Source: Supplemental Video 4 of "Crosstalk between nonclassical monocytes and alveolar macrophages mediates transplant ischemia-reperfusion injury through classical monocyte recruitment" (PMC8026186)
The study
The authors transplant left lungs between mice and ask what controls the arrival of the recipient's classical monocytes (CCR2+) in the graft after blood flow is restored, including whether the donor's own nonclassical monocytes have any part in it.

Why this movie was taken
It belongs to a pair (Videos 3 and 4) comparing grafts from donors given intravenous clodronate liposomes, used to deplete donor nonclassical monocytes, with a control, presumably PBS liposomes. The file has no treatment label; from the order it is probably the clodronate graft, but this is unsure. Intravital two-photon imaging of the lung in an anaesthetised, ventilated mouse. Green (some cells look yellow): CCR2-GFP cells, taken to be recipient classical monocytes. Red: tetramethylrhodamine dextran injected 5 min before imaging to show blood vessels. Single panel, field about 512 × 512 µm, scale bar 50 µm. The printed clock runs from 0 to about 29 min; time since reperfusion is not stated for this movie.

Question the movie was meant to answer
How many CCR2-GFP cells are in the graft, where are they relative to the vessels, and what do they do over time?

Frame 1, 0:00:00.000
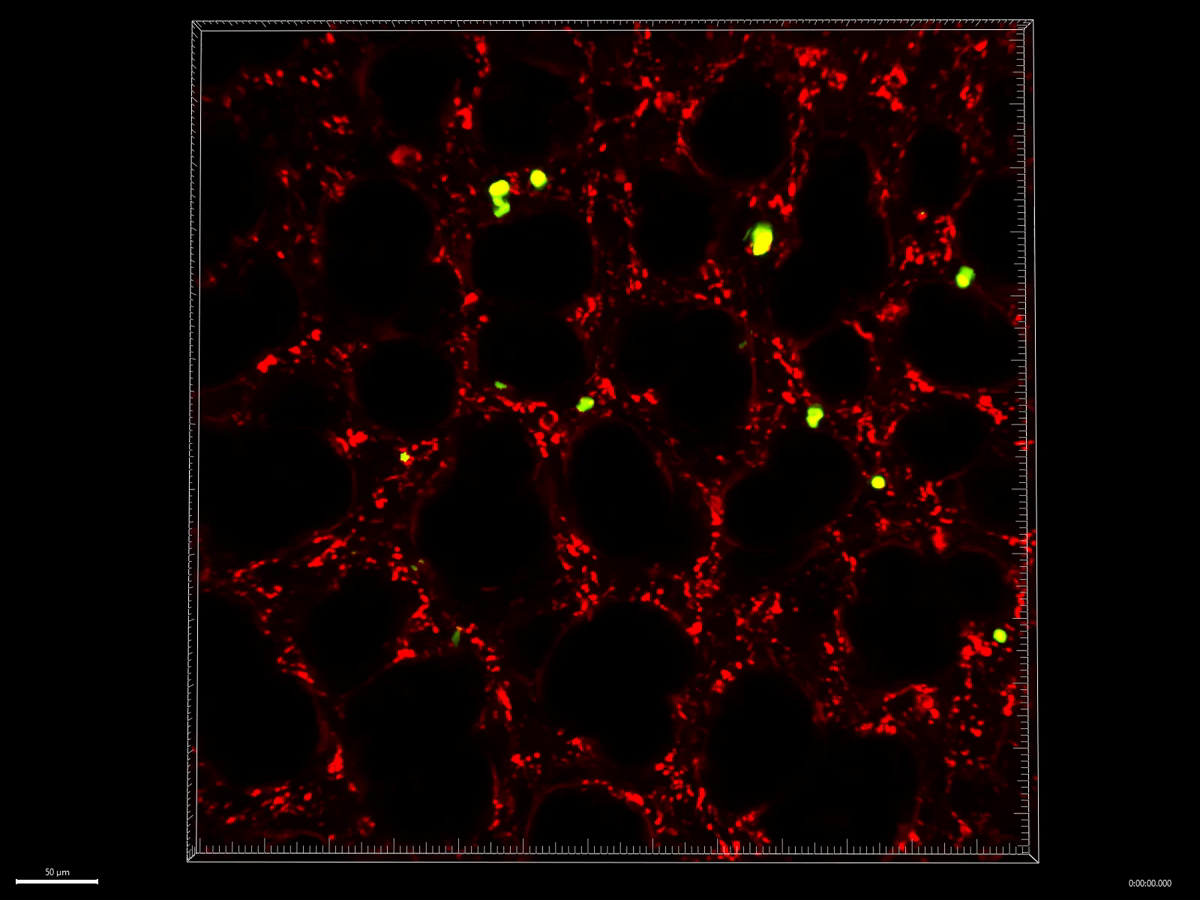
This is a transplanted mouse lung just beneath its surface: air-filled alveoli, the dark rounded spaces, are separated by thin septa that carry the capillary network. After reperfusion the recipient's blood runs through this donor bed, bringing CCR2+ classical monocytes from the recipient's marrow and spleen. In other inflamed tissues, CCL2 draws such cells in; they slow, adhere and may cross the endothelium, and in lung grafts they are known to help neutrophils extravasate. Capillaries here are about as narrow as a leukocyte, so a monocyte can also lodge simply by squeezing. The experiment asks whether donor nonclassical monocytes, which normally patrol this endothelium, help bring the recipient cells in; this donor was probably depleted of them.

At the start, recipient monocytes are sparse: about nine bright CCR2-GFP cells, plus a few dim fragments probably lying partly out of focus. They sit in septa or at alveolar margins, mostly singly and rounded, with one touching pair and one larger body that may be two cells. Dextran marks the septa as broken patches, consistent with a capillary mesh cut optically, uneven perfusion or dye taken up by cells. Whether monocytes are inside vessels is therefore unresolved; their yellow tint may be channel overlap rather than dextran uptake.

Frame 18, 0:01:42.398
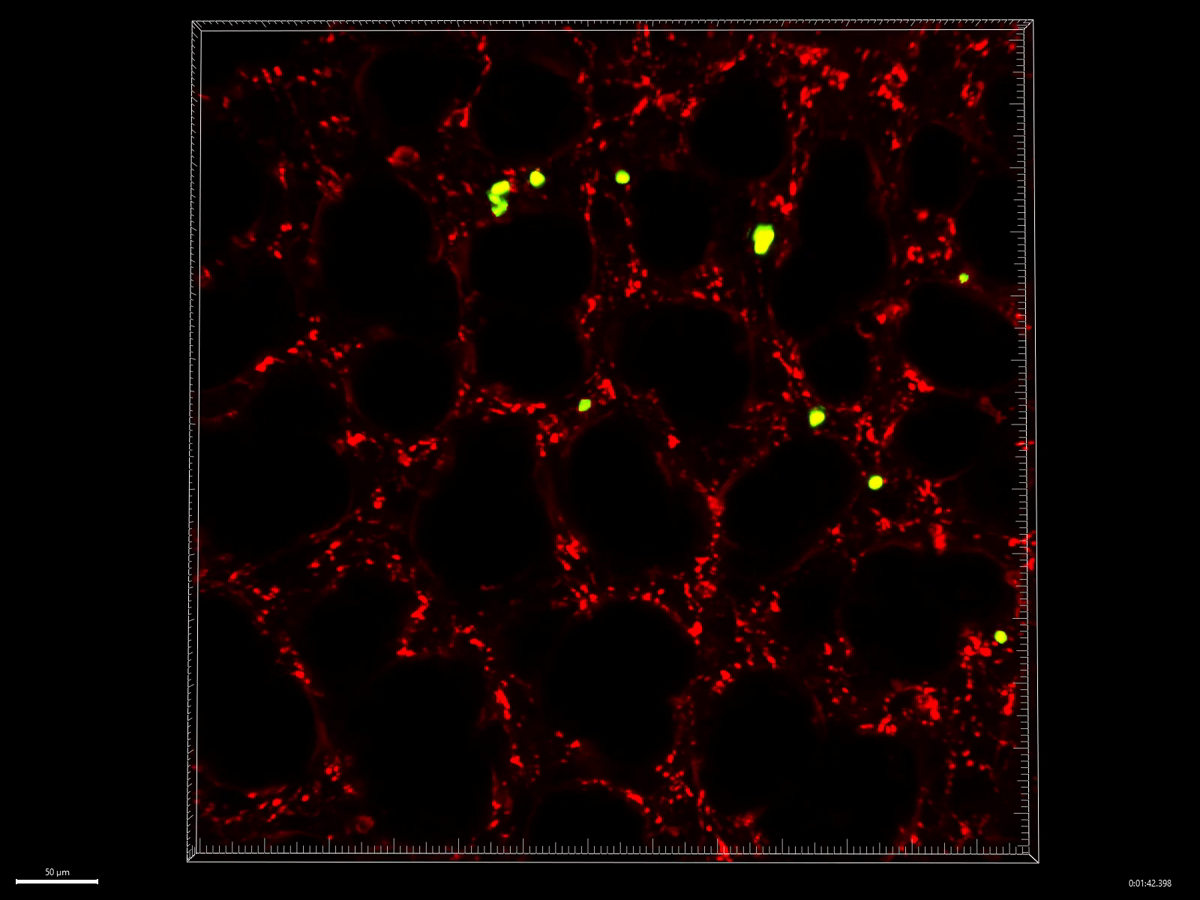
Most recipient monocytes are being held where they were: seven or so CCR2-GFP cells stay within a few micrometres of their starting sites for 100 s, far longer than free transit through a lung capillary, which usually takes seconds. That fits adhesion to endothelium or lodging in a narrow segment, and cells already outside the vessel would look the same. None crawls along a septum. The touching pair rearranges into a curved body, perhaps by active shape change.

One monocyte comes into view in a septum beside the upper group: its GFP is first seen at about 24 s and enlarges in place. A dim rounded spot already lay there at 0:00 in the dextran channel, where these cells also give some signal, so the cell was probably present just outside the imaged depth and did not arrive in the blood. Another, at an alveolar margin, shrinks steadily, as a cell leaving that depth would. The dim fragments also vanish and some alveolar outlines change, favouring a small shift of the imaged depth. The count, now about ten, therefore does not show net recruitment.

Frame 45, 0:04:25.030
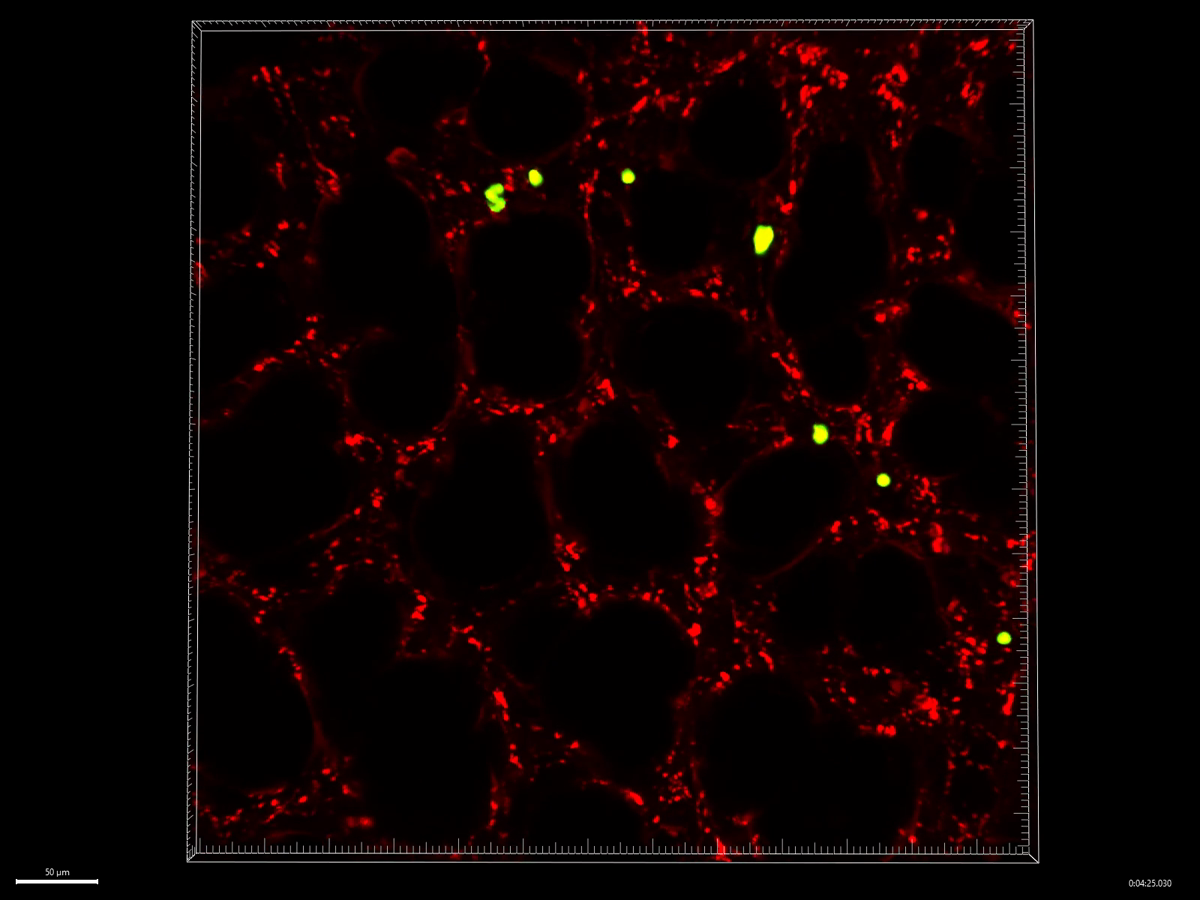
Most recipient monocytes remain held in the graft, now for more than four minutes, which makes slow transit through the capillaries still less likely. One has probably begun to crawl. This CCR2-GFP cell, at a septal junction, creeps about 7 µm toward the adjoining alveolar margin over the first four minutes, then moves about 4 µm farther by 4:25, within one 20 s sampling interval. Its nearest monocyte neighbour moves only about 2 µm overall and the local tissue drifts under 1 µm, so sideways tissue motion cannot explain the advance. A slide along a narrow capillary would look similar. The paired body keeps changing its outline without leaving its site.

Two monocytes are lost from view: the one already shrinking at an alveolar margin by about 2:06, and another in a central septum that fades in place by about 2:42. Both dwindle over several samples and leave a hazy spot in the dextran channel, so departure from the imaged depth is more likely than washout. No new cell arrives, so about eight remain, with no sign of net recruitment.

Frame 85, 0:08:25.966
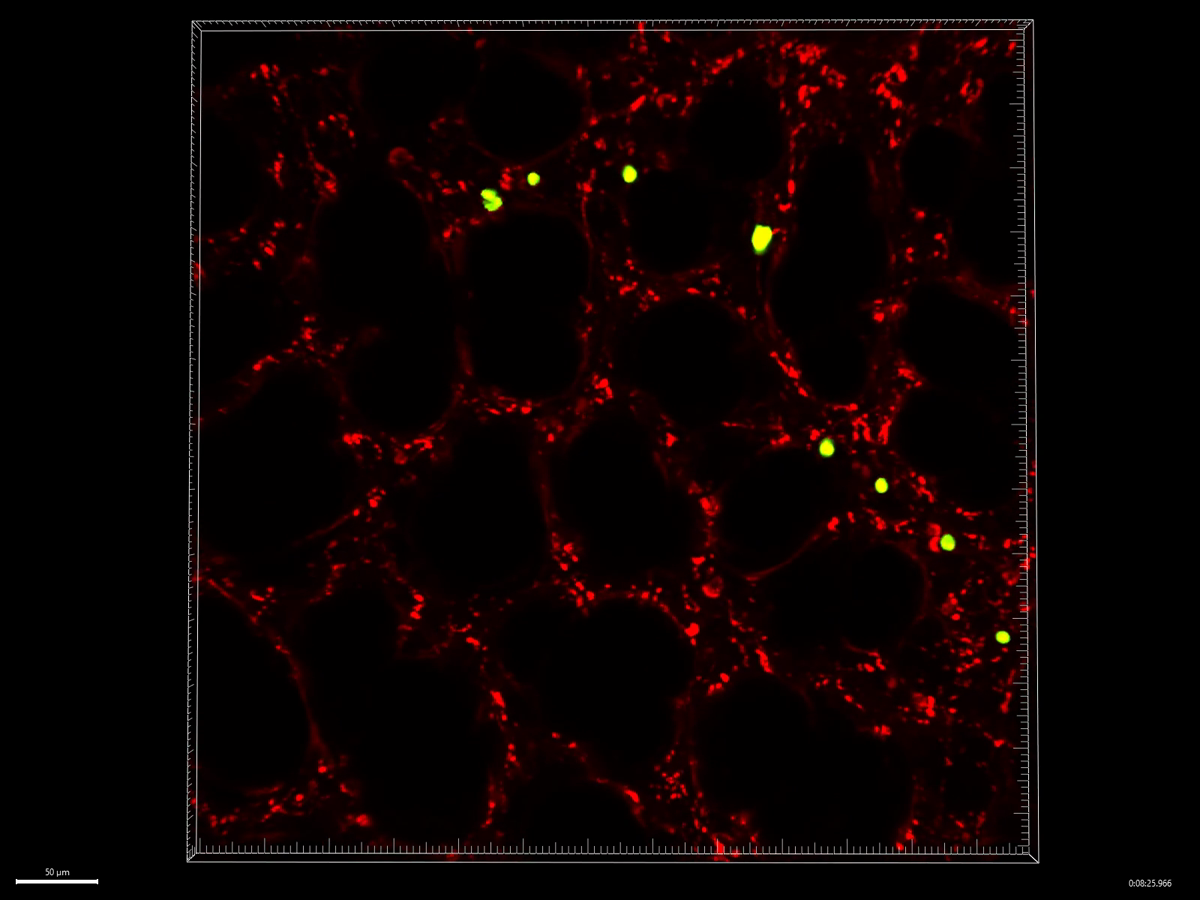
Most recipient monocytes stay held in the graft, the same cells now for over eight minutes, but two places show change. The crawling monocyte advances again: it is elongated at about 5:01 to 5:25, steps roughly 6 µm along the alveolar margin by 5:43, rounds up and then moves only about 3 µm more. Since 0:00 it has travelled about 20 µm, averaging 2 to 3 µm/min, while its nearest monocyte neighbour moved about 3 µm. Slow, pausing progress in one direction favours crawling, although slipping along a narrow capillary remains possible. It is slower than the roughly 10 µm/min reported for patrolling monocytes in lung vessels (PMC5742122).

One more CCR2-GFP cell comes into view in the septum further along. A faint body lies beside a dextran patch at 4:25; its GFP is a speck at 4:43 and reaches full size at about 5:43, and it then stays put. Filling in over more than a minute suits a cell rising into the imaged depth better than arrest from flowing blood. The upper monocytes change apparent size in opposite directions, one shrinking and another enlarging, as a slight tilt or depth shift of the tissue could produce. About nine cells are present, as at the start, so net recruitment remains undetectable.

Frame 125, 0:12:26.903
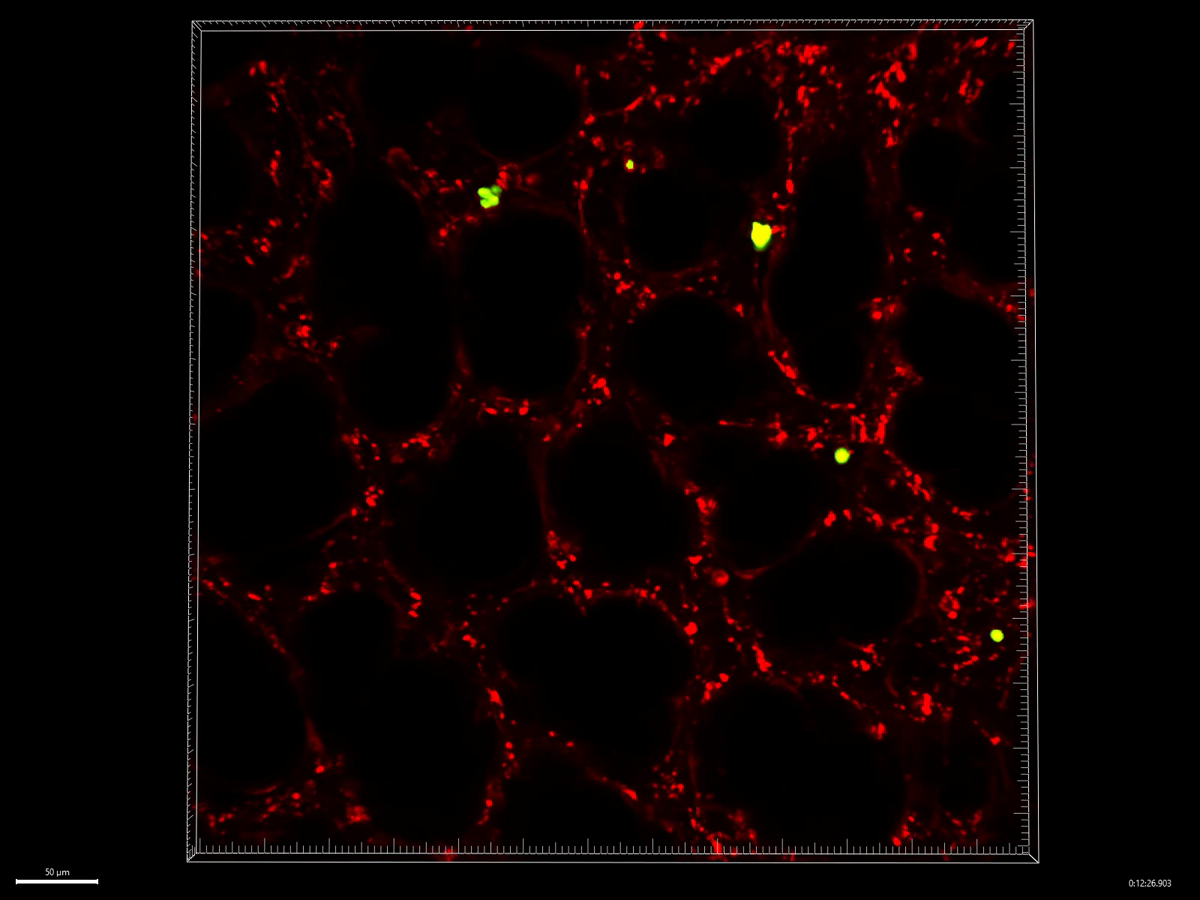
The graft loses GFP-bright monocytes from view, but most have probably sunk out of the imaged depth without leaving the tissue. About nine cells, with the pair counted as two, become about six, one just a speck. The small monocyte near the lobed pair loses its GFP signal by 9:26, yet a dim rounded body stays at its site in the dextran channel. The next upper cell dwindles to a speck. Beside the dextran patch another changes shape, creeps about 7 µm and drops out at 11:26, leaving a faint body that creeps onward.

One change is a real exchange. Between 9:26 and 9:44, consecutive samples about 20 s apart, a monocyte vanishes from the septum leaving no dim body, and one appears about 30 µm away, touching the crawling cell at the alveolar margin. If it is the same cell, it averaged about 90 µm/min, far above the roughly 10 µm/min of patrolling monocytes in lung vessels (PMC5742122), so release into flow and re-arrest is more likely than crawling. A second cell taking its place is equally possible. The two stay in contact for over two minutes, and the upper one advances about 9 µm between 11:26 and 12:02. By 12:26 the newcomer is gone without a remnant, through departure or overlap in depth. The large body and the lobed pair persist past twelve minutes.

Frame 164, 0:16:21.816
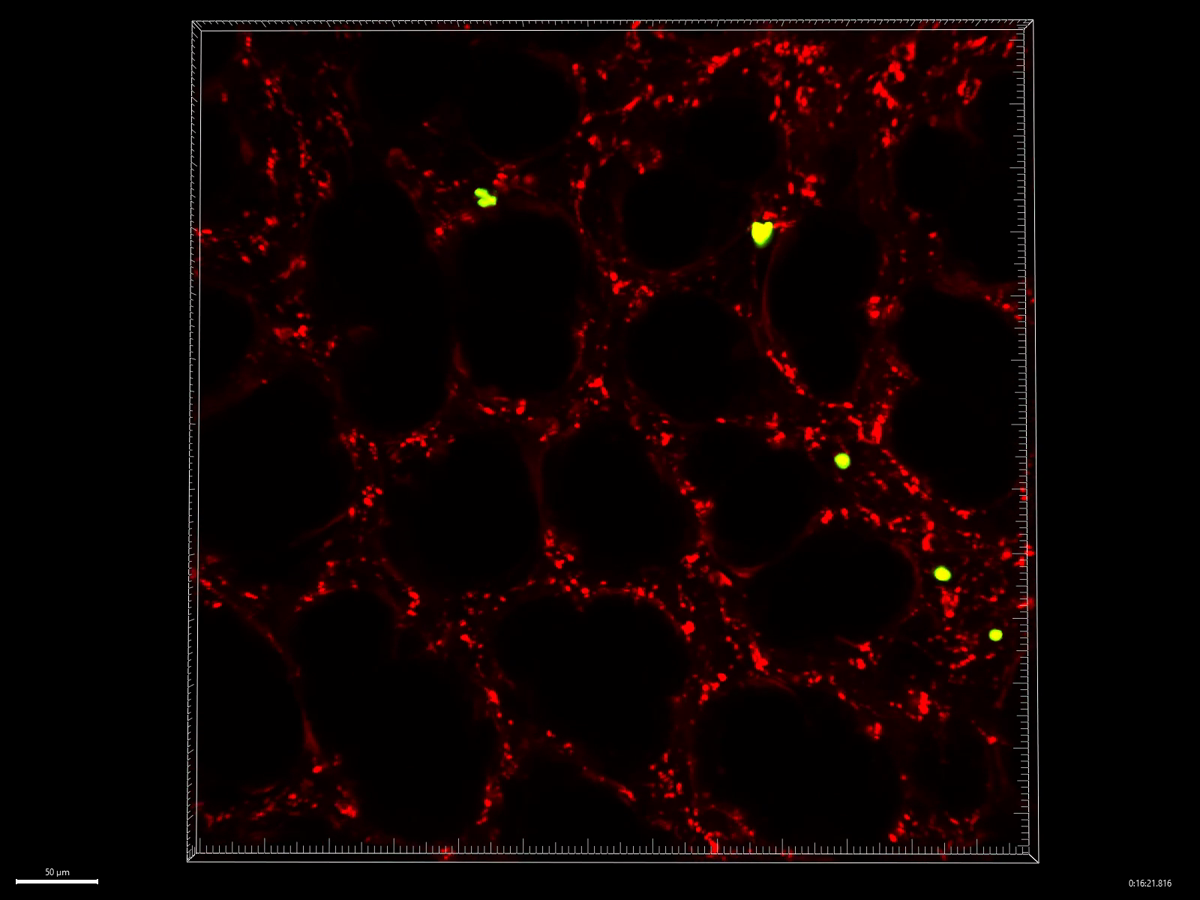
A recipient monocyte returns to view and is held, which need not mean a new arrival. The faint body left below the dextran patch slides about 9 µm along the septum and sharpens beside the lower right alveolus by 13:03. CCR2-GFP appears on it as a small spot at 13:21, is larger at 13:45 and full by about 14:21. This is most simply the cell lost at 11:26, creeping along the septum while outside the imaged depth and then rising back into it. A different cell taking the same path cannot be excluded, but the gradual return does not look like sudden arrest from blood. It then stays within about 4 µm for two minutes.

The upper speck has lost its GFP by 12:44, but its dim body lingers there and fades only by about 16:00, as a cell sinking in the tissue would. About five bright bodies remain, with the lobed pair as one, and the small monocyte near that pair persists as a dim spot. The monocyte at the alveolar margin stops advancing and only drifts about 5 µm back and forth, so its crawl has paused. The large body stays past sixteen minutes, as does the lobed pair, whose lobes still rearrange. The dextran still cannot show which cells are intravascular.

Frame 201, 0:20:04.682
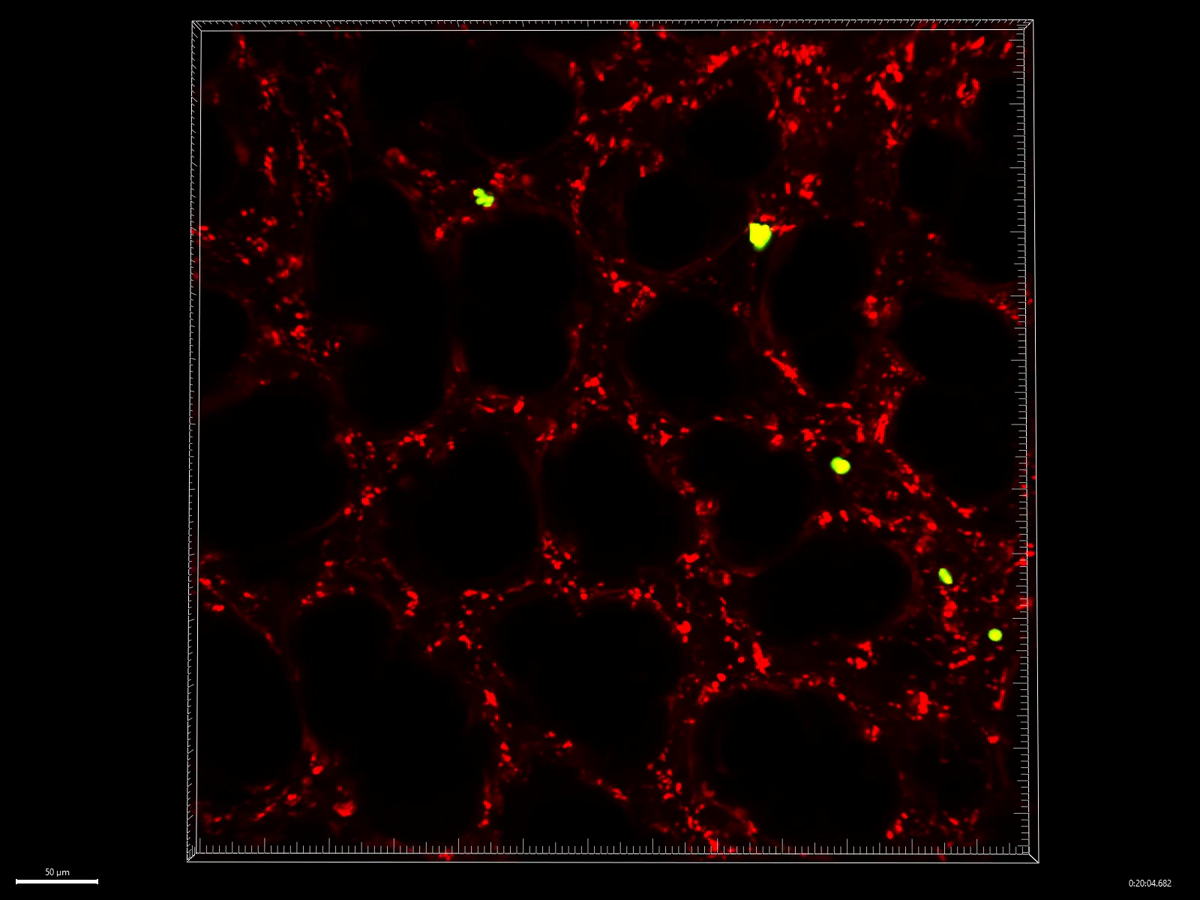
The graft now holds a small, stable set of recipient monocytes: the same five bright CCR2-GFP bodies remain for nearly four minutes, with no visible arrival or loss. The small monocyte near the lobed pair also stays at its site as a dim body, so the bright count understates the cells retained.

Retention does not mean inertness. The monocyte beside the lower right alveolus is round until about 18:46, narrows by 19:04 and is a slanted body from 19:22 on, shifting about 4 µm, part of it with the tissue. It may be polarising before it crawls, or squeezing into a tight capillary segment. But it also shrinks, and at 19:22 alveolar outlines and dextran patches shift across the field, so a changed optical slice through the cell could account for much of this. The monocyte at the alveolar margin moves only about 3 µm and broadens, and the large body and lobed pair keep reshaping at their sites.

Dextran stays punctate at largely the same places, which favours trapped or internalised dye over evenly filled capillaries. It therefore gives no evidence that any monocyte has crossed the endothelium.

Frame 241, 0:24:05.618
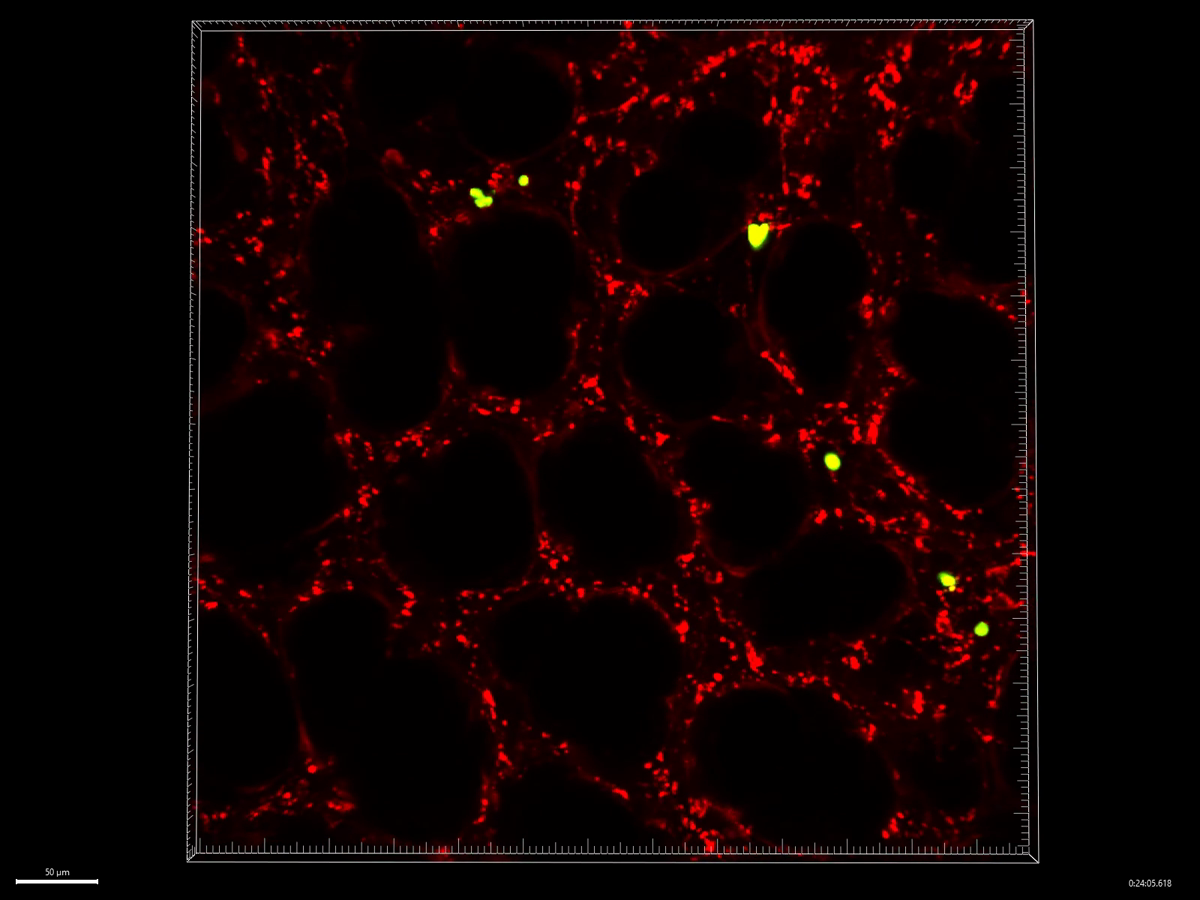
The graft still holds a persistent core of recipient monocytes, and the two sites that gain and lose CCR2-GFP probably keep their cells throughout. The slanted monocyte beside the lower right alveolus loses its GFP by 20:46, but a dim body remains there until GFP returns within about 2 µm at 23:05. Near the lobed pair, the small monocyte last bright at about 9:02 lights up again at 20:46, drops out at 22:05, is a speck at 22:41, drops out at 23:23 and is back at 24:05; its dim body never leaves. These are best read as held cells at the edge of the imaged depth.

Lung motion supports this: between 20:46 and 23:41 the tissue shifts back and forth, and the small monocyte is bright mostly in one tissue position and weak or absent in others. The two sites differ in timing, as cells at different depths would. Successive cells lodging at one segment are now unlikely.

The rightmost monocyte moves about 9 µm; local tissue drifts roughly 3 µm the same way, leaving possible slow crawling of 1 to 2 µm/min. The large body becomes notched, consistent with two cells in contact. The bright count swings between four and six, without clear net recruitment.

